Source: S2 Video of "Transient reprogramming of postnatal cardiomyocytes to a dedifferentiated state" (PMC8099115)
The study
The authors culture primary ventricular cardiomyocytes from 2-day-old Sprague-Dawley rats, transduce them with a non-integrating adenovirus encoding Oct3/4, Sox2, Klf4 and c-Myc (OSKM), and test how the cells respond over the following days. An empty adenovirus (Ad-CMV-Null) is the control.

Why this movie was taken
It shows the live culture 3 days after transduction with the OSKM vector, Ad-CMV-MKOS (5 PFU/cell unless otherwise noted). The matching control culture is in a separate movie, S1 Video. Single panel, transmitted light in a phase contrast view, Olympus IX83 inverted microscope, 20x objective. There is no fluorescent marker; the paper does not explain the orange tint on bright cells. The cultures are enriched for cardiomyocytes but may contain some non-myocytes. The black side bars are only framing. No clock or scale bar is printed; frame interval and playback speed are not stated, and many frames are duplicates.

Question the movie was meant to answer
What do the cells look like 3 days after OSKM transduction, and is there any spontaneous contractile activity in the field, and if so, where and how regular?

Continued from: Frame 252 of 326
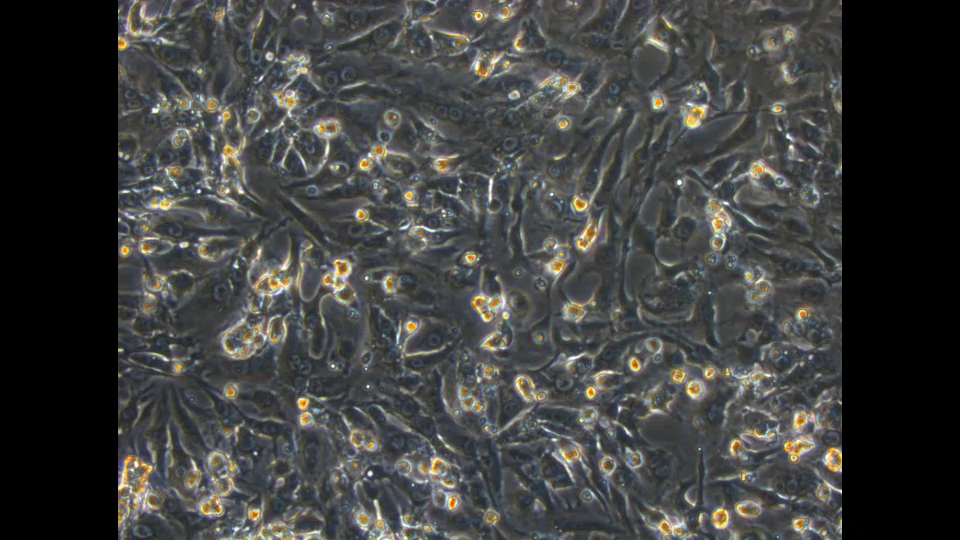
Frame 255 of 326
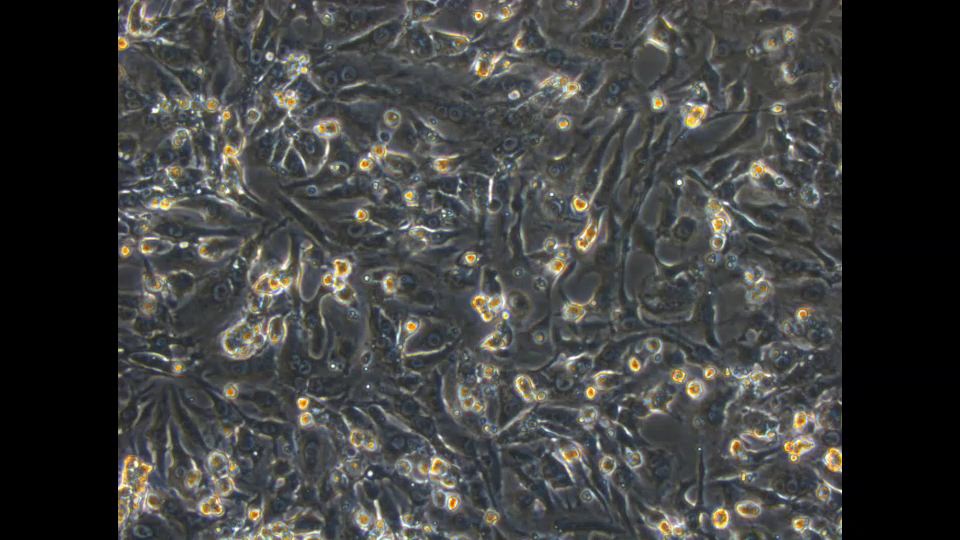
Relaxation continues, and most of the layer is nearly back to its resting shape, with about a third of the peak displacement left on average. The bright rounded cell on the strand beside the large focus has almost fully recoiled, and the rounded pair beyond the lower focus is close to its starting place. Only the lagging sites near the edges of the field stay well displaced and have just begun to return.

At near real-time playback the layer has gone from rest through peak to this point in about 0.4 to 0.5 seconds, a plausible course for a neonatal rat twitch. Recoil to the original positions shows that the pull was reversible, as expected of sarcomere shortening followed by calcium removal, and not the slow, lasting displacement that a crawling, rounding or detaching cell would make. The late places may clear calcium more slowly or be held by stiffer neighbours; the movie cannot tell which.

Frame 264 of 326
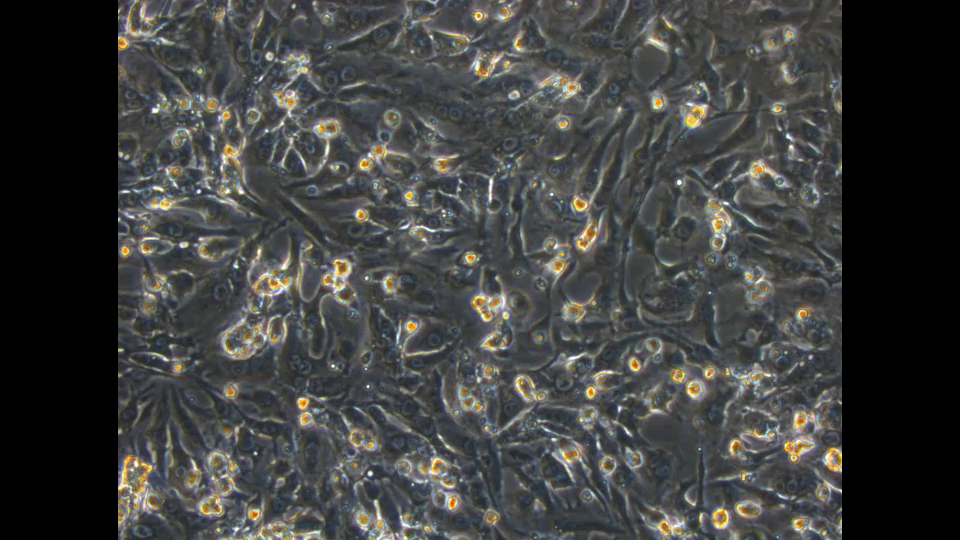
The myocytes finish relaxing and the layer returns to rest. The rounded cells flanking the large focus, the strands beside them and the rounded pair beyond the lower focus settle close to their starting positions, and the late-moving sites near the edges of the field recoil too. No second contraction follows.

The full cycle, from the first pull to near-complete recoil, takes about 0.5 to 0.7 seconds at near real-time playback, with a rise faster than the fall, as in a normal myocyte twitch. The small displacement that remains is too slight to separate from image encoding. The single beat shows that excitation, calcium release, sarcomere shortening and relaxation all still work in at least part of this layer, and that the cells share a trigger. What is scarce is the trigger itself: the long quiet before this beat is better explained by rare spontaneous firing, or by impulses seldom reaching the field, than by a general failure to contract.

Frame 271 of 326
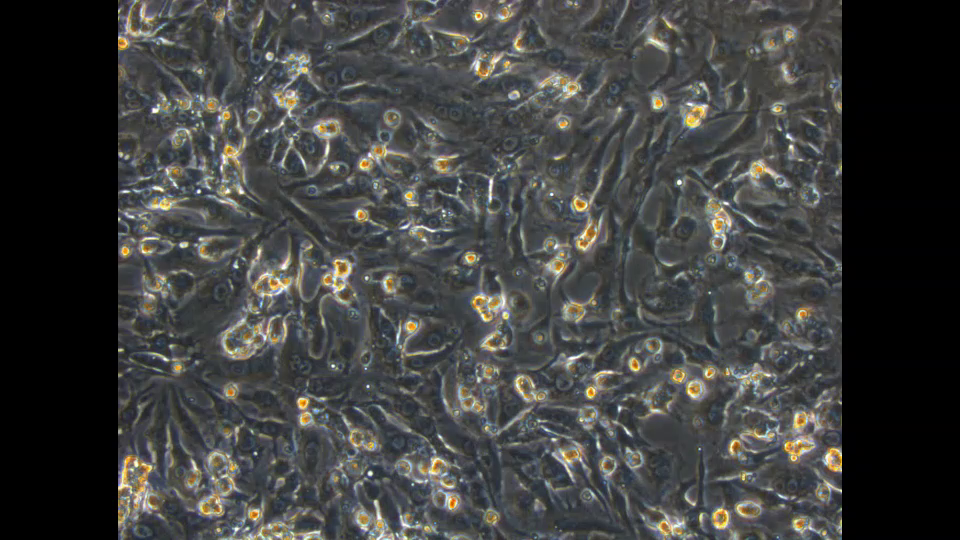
The layer is at rest again after its one beat. In the centre of the field, the clustered rounded cells, the large flat cell beside them, the forked process with its single rounded cell and the V-shaped meeting of strands below keep their shapes and spacing, and the cells flanking the large radial focus stay where relaxation left them. Fine texture sharpens slightly without displacing any cell edge, as image encoding would produce.

At near real-time playback, nearly a second has passed since the contraction began, and no second one has started. Healthy neonatal rat cultures can beat about twice a second (129 beats per minute in PMC3440323), so another beat would have been expected by now if this one belonged to a fast train. The strands' resting geometry still fits steady adhesion and cytoskeletal tension, on which the calcium-triggered twitch was briefly superimposed.

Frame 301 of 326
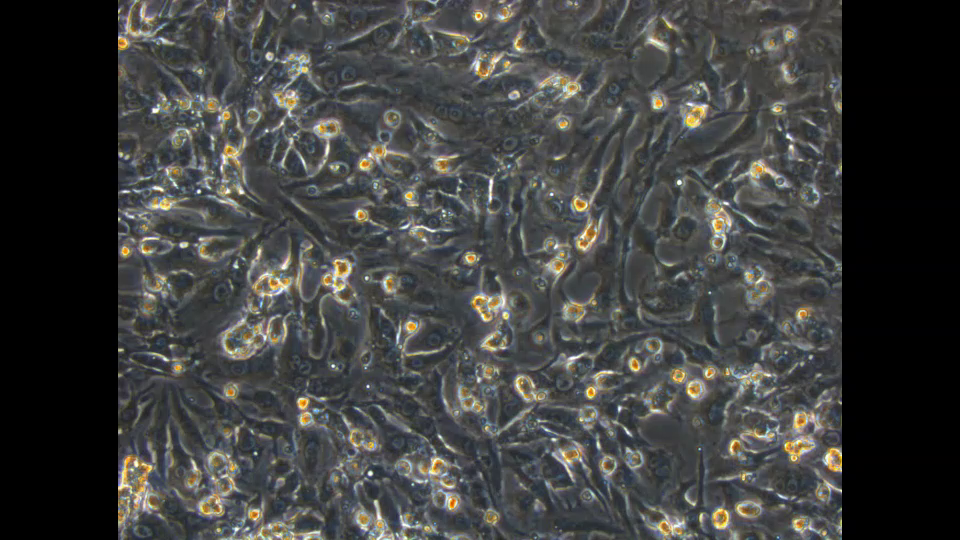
The layer stays at rest. The clustered rounded cells, the thin forked process and the V-shaped meeting of strands in the central field keep their shapes and spacing throughout, as do the strands of both radial foci, with no further pull-and-release and no slow net shortening.

At near real-time playback, almost two seconds have passed since the single contraction began, so it does not belong to a regular beat of about once a second. The coordinated twitch also limits how cell composition can explain the quiet: a field made almost wholly of fibroblasts, or of myocytes without working sarcomeres, would not contract together. Myocyte loss may still matter in part, since fewer pacemaking cells would make firing rarer and the patches that hardly moved could be non-myocytes. Staining for sarcomere proteins such as cardiac troponin T, alongside a fibroblast marker, would show which cells shorten and which merely follow.

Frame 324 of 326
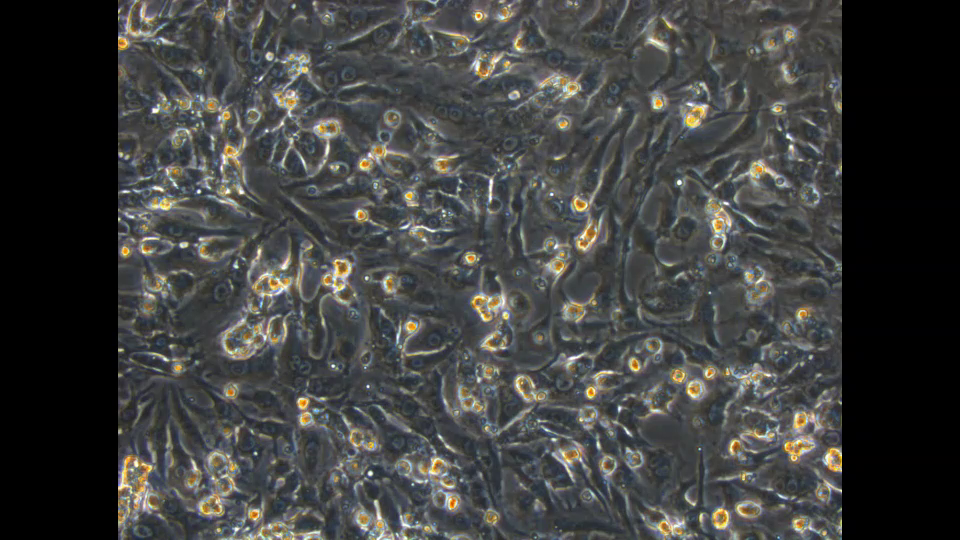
The layer reaches the end of the recording at rest, without a second beat. In the central field, the clustered rounded cells, the thin cell margins beside them and the V-shaped meeting of strands keep their spacing, and the strands of both radial foci neither pull in nor recoil. The movie therefore holds one contraction, spread over much of the field, after about eight seconds of quiet and followed by more than two; those times assume near real-time playback. One event gives no rhythm.

The empty-vector control at day 3 contracts about 17 times in a recording of the same length, roughly every 0.6 seconds on the same assumption, and the cells move about as far with each beat. In these two fields, the OSKM culture thus differs mainly in how often it beats and not in how far it moves. That points to reduced pacemaking or fewer impulses reaching the field more than to lost sarcomeres. One field per condition cannot establish the cause.

Three days after OSKM transduction, the cells are spread and attached, with many refractile rounded cells among them and no obvious compact colony.

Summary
Neonatal rat ventricular myocytes normally beat when some cells depolarise spontaneously, gap junctions carry the excitation to neighbours, calcium enters and releases more from the sarcoplasmic reticulum, and sarcomeres shorten. Three days after OSKM transduction, the cells form a nearly continuous layer of flat and elongated cells, some converging on radial foci, with many rounded refractile cells on top. The layer is at rest from frame 1 to 241 (about 8 seconds if playback is near real time, which is assumed). Between frames 241 and 243 many cells across the field begin to contract together; they peak at frames 246 to 250, are about half relaxed by 252 and nearly back at rest by 264, a twitch of roughly 0.5 to 0.7 seconds. No second beat follows before the end. Some myocytes therefore still fire or follow, release calcium, shorten and relax. The long quiet is better explained by rare triggering, through reduced pacemaking or few impulses reaching the field, than by a general loss of contraction.

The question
The movie answers largely. Appearance: an attached layer of mixed spread and elongated cells, numerous rounded cells, and no obvious compact colony (frame 1, little changed at 324). Spontaneous contraction is present but sparse: one coordinated beat (frames 243 to 258), detectable over about a fifth of the field in scattered patches. It is strongest at a rounded pair beyond the lower focus and along the strands flanking the large focus, while the centres of both foci and the central rounded cluster hardly move. Regularity cannot be measured from one event, but fast, regular beating is excluded for this recording. The matching empty-vector control contracts about 17 times in the same number of frames, with similar displacement per beat, so the difference lies in frequency. Whether OSKM causes it needs more than one field per condition, and absolute timing is unknown.

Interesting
1. Cells across the field start to contract within about 0.1 seconds of each other, so they probably share an impulse through gap junctions. I am confident that the contraction is coordinated, less so of the route, because a new image comes only about every third frame. Fast calcium or voltage imaging would show where the impulse starts, and electrical pacing would test whether the layer follows regular triggers; if it does, pacemaking is the weak step.

2. The radial foci are not the centres of shortening. Cells flanking the large focus are pulled away from it during contraction and return during relaxation, while the focus stays still. It may be a firm adhesion, a balance of pulls, or non-contracting cells. Confidence in the direction is high, in the cause low. Troponin T and vimentin staining with traction force microscopy would test it.

3. Many rounded refractile cells stay in place throughout; some tremble slightly in no settled direction, and others ride along with the beat, so these remain attached to the layer. They could be dying, hypercontracted, poorly attached or mitotic; their abundance is clear, their identity is not. Annexin V, phospho-histone H3 and troponin T staining, compared with empty vector, would separate these.

